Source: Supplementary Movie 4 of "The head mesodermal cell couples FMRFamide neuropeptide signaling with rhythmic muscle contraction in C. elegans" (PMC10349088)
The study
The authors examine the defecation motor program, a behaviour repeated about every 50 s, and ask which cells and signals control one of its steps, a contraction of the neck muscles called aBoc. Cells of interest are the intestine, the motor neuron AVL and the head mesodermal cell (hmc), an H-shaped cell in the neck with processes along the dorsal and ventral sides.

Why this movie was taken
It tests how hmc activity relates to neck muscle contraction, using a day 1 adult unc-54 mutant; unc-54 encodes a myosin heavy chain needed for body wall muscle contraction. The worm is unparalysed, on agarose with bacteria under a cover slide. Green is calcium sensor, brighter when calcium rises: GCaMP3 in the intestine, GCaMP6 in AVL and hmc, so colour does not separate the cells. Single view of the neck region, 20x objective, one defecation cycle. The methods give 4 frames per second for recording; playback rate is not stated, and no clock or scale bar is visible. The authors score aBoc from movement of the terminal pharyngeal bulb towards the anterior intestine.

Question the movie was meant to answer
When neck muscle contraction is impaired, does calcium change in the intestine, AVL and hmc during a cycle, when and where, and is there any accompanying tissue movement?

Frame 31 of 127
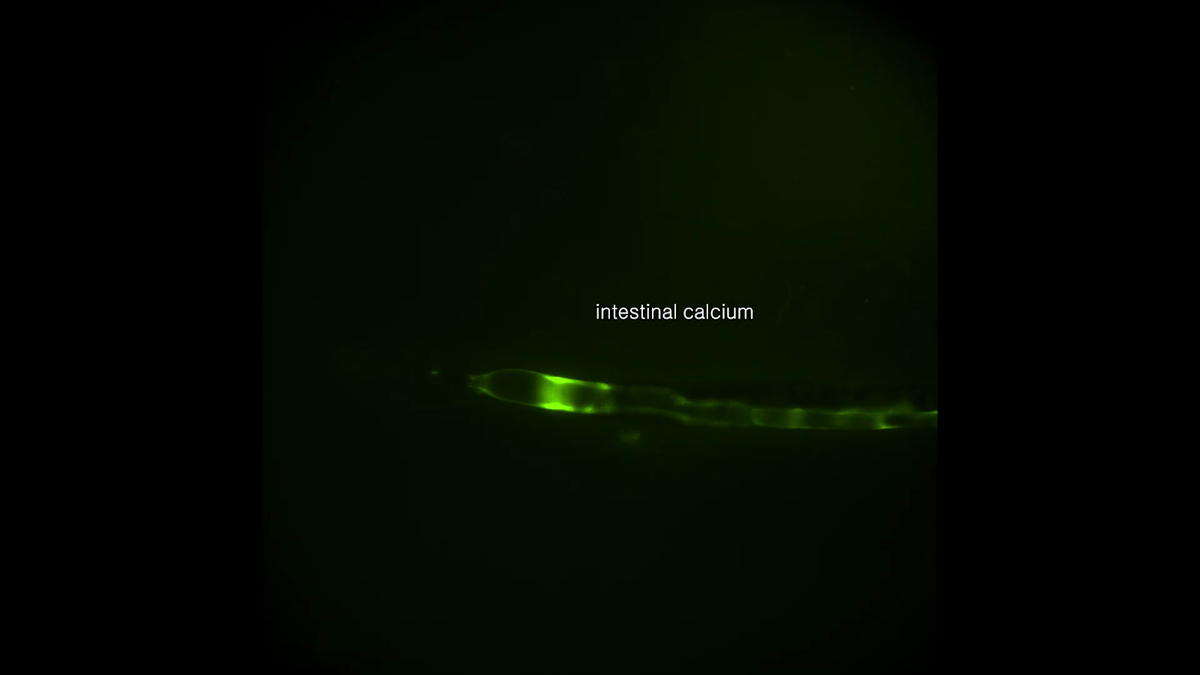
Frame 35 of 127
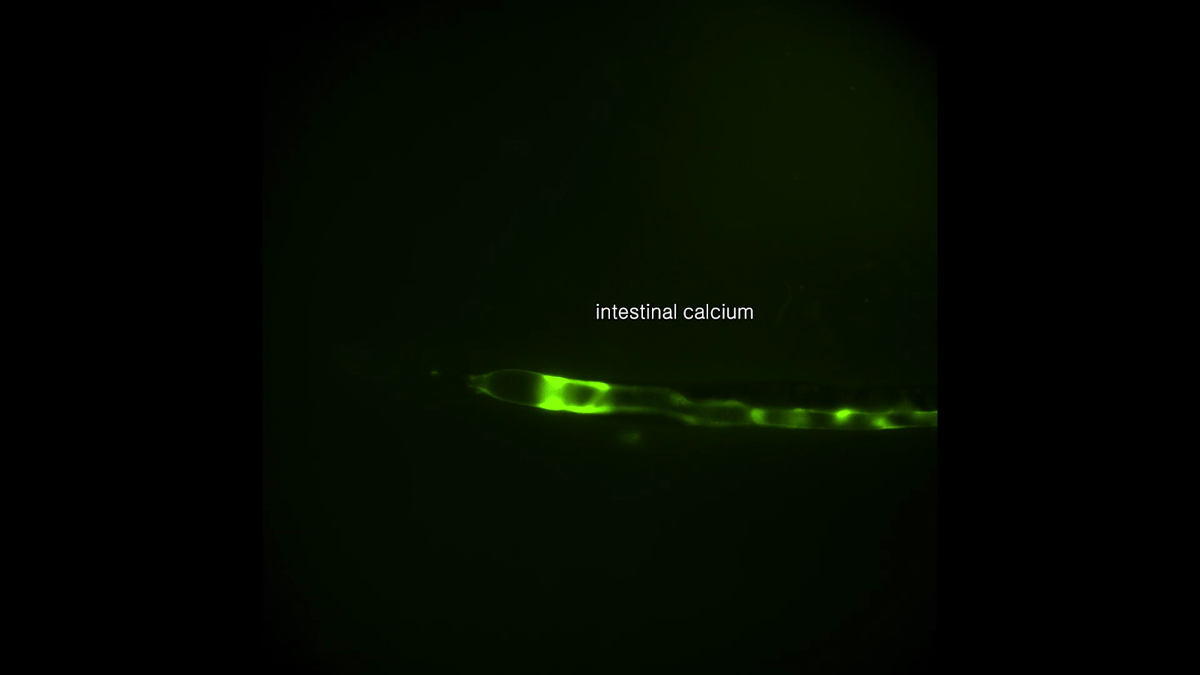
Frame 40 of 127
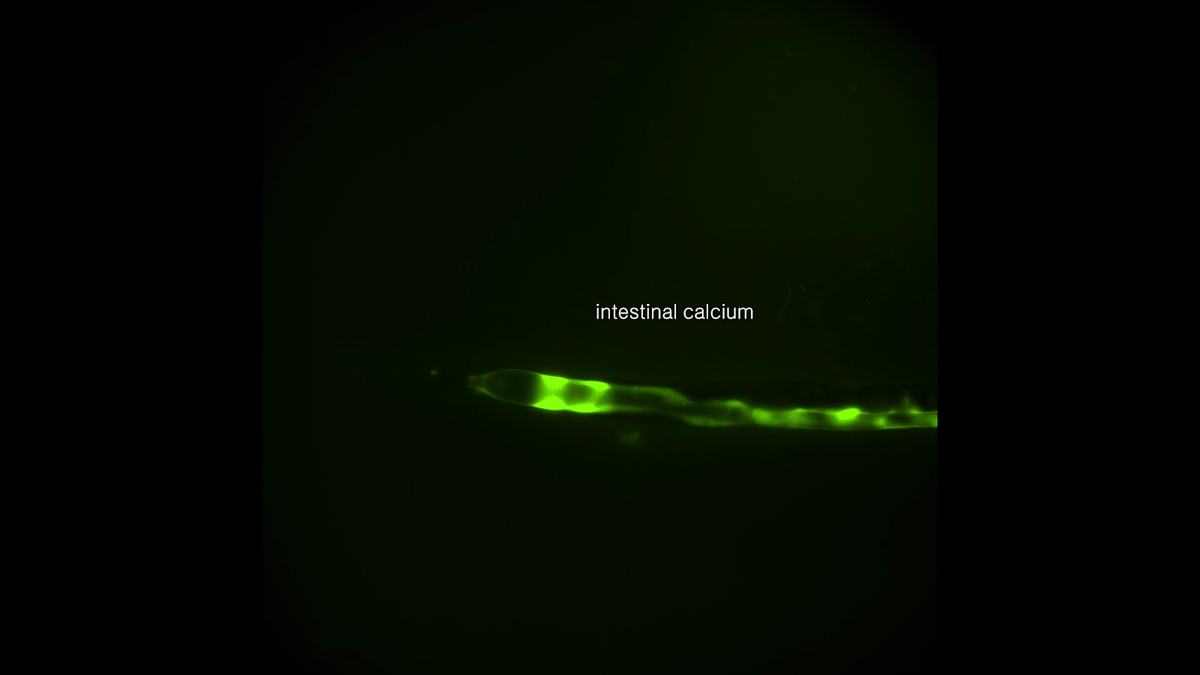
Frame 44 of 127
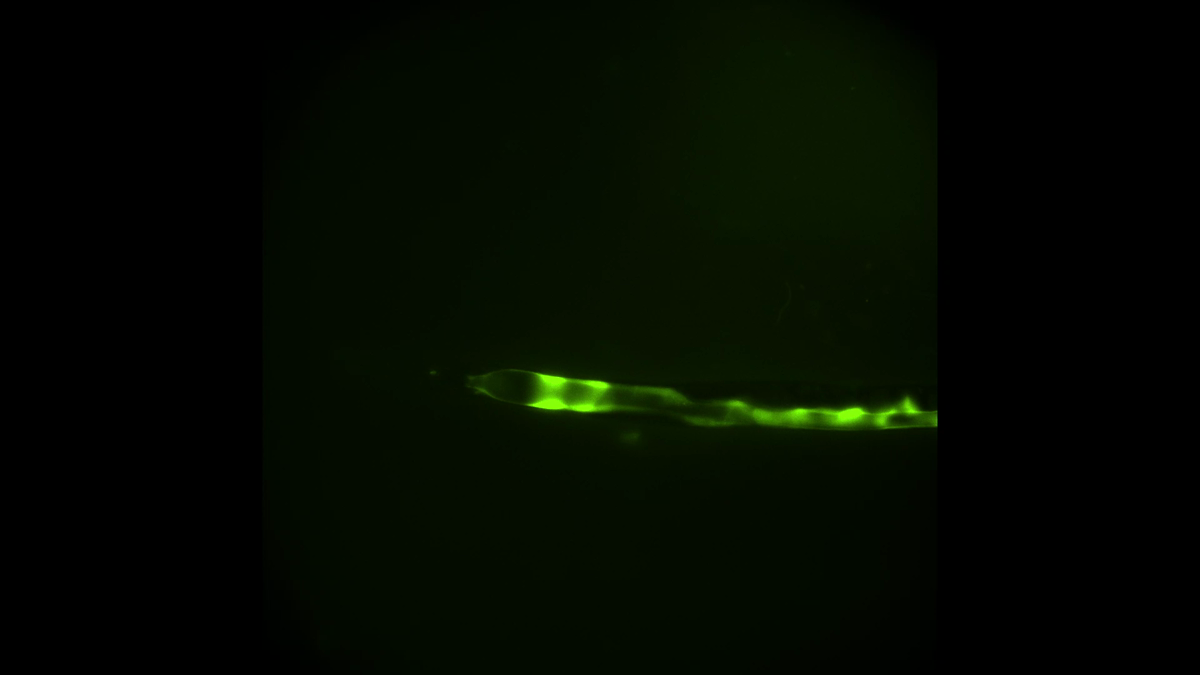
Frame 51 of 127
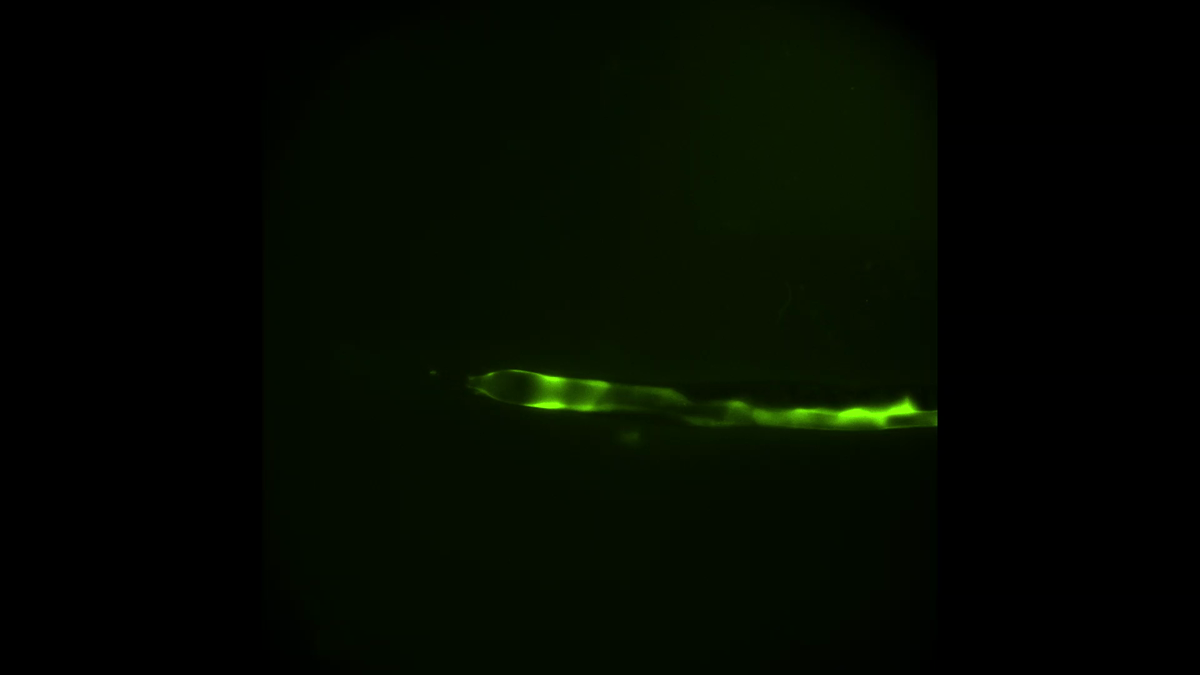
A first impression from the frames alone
Visible intestinal calcium does not follow one tail-to-head sweep: the ring behind the front leads, distant patches rise late, the foremost cells rise last. The ring behind the oval climbs first (frame 28) and is fading by frame 44. A distant pointed wall and its neighbouring patch are still brightening at frames 42-46, and the foremost cells rise only at about frames 46-62. The order holds relative to each region's resting signal, and opposite changes occur in the same images, so a global focus shift or bleaching does not explain it. The wave is usually described as running from posterior to anterior. Possible causes are a local initiation site near the front, a second release in distant cells, or cells that differ in store content or sensor amount. The mutant's altered gut load or stretch might also move the initiation site; that is a guess.

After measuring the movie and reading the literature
Visible gut calcium does not sweep tail-first
In one calcium cycle of one muscle-mutant worm, the visible gut brightens first in a ring just behind the front end, then in scattered patches further back, and last in the foremost cells; the paper's normal worm also shows front gut ahead of middle gut, but not clearly the late foremost cells.

Tests this claim needs but could not have: the whole gut of the unc-54 animal in view, more than one cycle per animal, unclipped raw images and a reference dye. What follows is one cycle in one worm.

The worm gut fires a calcium wave about every 50 s, usually described as starting at the tail end and running forward. In this unc-54 animal the visible gut does not follow that order. The animal is nearly still. A ring just behind the dark oval is 1.26 times rest at frame 26, when 0 of 12 more distant regions exceed 1.2; 2 do at frame 28, 8 at 31, 11 at 35. A pointed wall far down is still at 1.23 at frame 37, then reaches 7.4 by 46 while the ring fades. The foremost dorsal wall is last, from frame 46 to a peak near 60-62. Shifting regions by up to 3 px keeps ring, wall and foremost wall apart. A stable blob and opposite changes in one image argue against drift, focus or bleaching. Weak points: the ring clips, its baseline may already be raised, and its lead over the earliest distant regions is one exposure.

One correction: the bright ventral tip from frames 58-60 is hmc, which jumps with AVL and stays high. The dorsal wall rises earlier and decays sooner, so it is probably gut (int1, inferred).

Does it repeat? In wild type, 4 of 4 segments at 4-18% of the path reach half-rise at frames 40-42 and 17 of 17 further back at 44-46. But a rear spot lights in the same image as the front, so this is front and rear ahead of the middle, not a front-only start. In unc-9 the back-middle of the front block precedes its tip, with a far-edge spot also early. In frpr-17 the tip comes first, against the late-foremost part. So late foremost cells occur in 2 of 4 movies, and the delay of about 2 s only in unc-54.

The best reading is ordinary variability with several near-simultaneous starting places. A fast tail-first wave from outside the view remains possible. The mutation is not needed for front-ahead-of-middle order; whether it lengthens the foremost delay is untested.

The source paper uses the gut signal only as a time mark. Nearest opened paper: PMC2409367, which says opposite-direction waves have been seen; another maps onset along the axis and calls it poorly defined; egl-8 waves can start mid-gut. The primary wave papers were not readable. What is left as new is a detailed single case: real, but modest.

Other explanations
1. A normal tail-first wave that began out of view and crossed too fast to resolve, with the front ring more sensitive or with higher resting calcium: about 20%. For: rear cropped; g930 at the right edge is among the earliest distant regions (1.26 at 28, 2.39 at 31); wild-type rear spot at frame 40; ring rest level high. Against: ring leads in F/F0; the wild-type 68-90% segments are still at rest while the front is up to 3.5 times.
2. unc-54-specific change from altered gut load or stretch: about 15%. For: lumen looks wide; the roughly 2 s delay of the foremost wall is not matched in any of the 3 other movies (about 0.4-1 s in unc-9). Against: front ahead of middle is present in wild type. So a mutant effect on the start place is unsupported, and one on the foremost delay is untested.
3. Focus, drift, bleaching or display artefact: under 5%. Against: still animal, stable blob, opposite changes in one image.
4. The foremost rise is hmc, not gut: true for the ventral tip from frames 58-60; unlikely for the dorsal wall, which rises from 46 and decays much faster.
5. The late wall and second step of g880 are another cell of a left/right pair, or a second release. Cannot tell; cell borders are not visible.

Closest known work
Nearest: PMC2409367 (opened): gut calcium waves sweep anteriorly, and 'waves progressing in the opposite orientation have also been observed', citing Nehrke 2008. Same: departure from tail-first. Left as new: the detailed order in one unc-54 cycle (ring, patches, late wall, foremost wall).
PMC9120479 (opened): Fig. 5e plots onset, half-peak and peak of gut calcium along the axis in wild type; Discussion says the wave lacks 'well-defined temporal and spatial initiation and termination time points'. Same: order is loose. Differs: I read text and legend and could not see the map.
PMC4657007 (opened): usual posterior start; in egl-8 waves sometimes start mid-gut and/or go rearward; in inx-16 lost, misdirected or slowed. Differs: genotype.
PMC9374441 (opened): standard posterior-to-anterior model.
Not found in searches, not read: Nehrke 2008, Peters 2007, Teramoto and Iwasaki 2006, Espelt 2005. A closer match there cannot be excluded.

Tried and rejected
First crop and kymograph used the wrong rows and were discarded. Automatic midline profiles of moving worms include on-screen text and, in wild type, a refocus; they are not used as main evidence. The wild-type rerun with a post-refocus baseline and block profiles are used with the limits stated; the frpr-17 and wild-type blocks are partly clipped and lengthen with motion. The front-most wild-type segment (0%) is clipped and its half-rise (37) is not counted. Focus, drift and bleaching rejected as the cause of the order in unc-54. My earlier stronger wording, that a front start with late foremost cells repeats across movies, was dropped after counting.

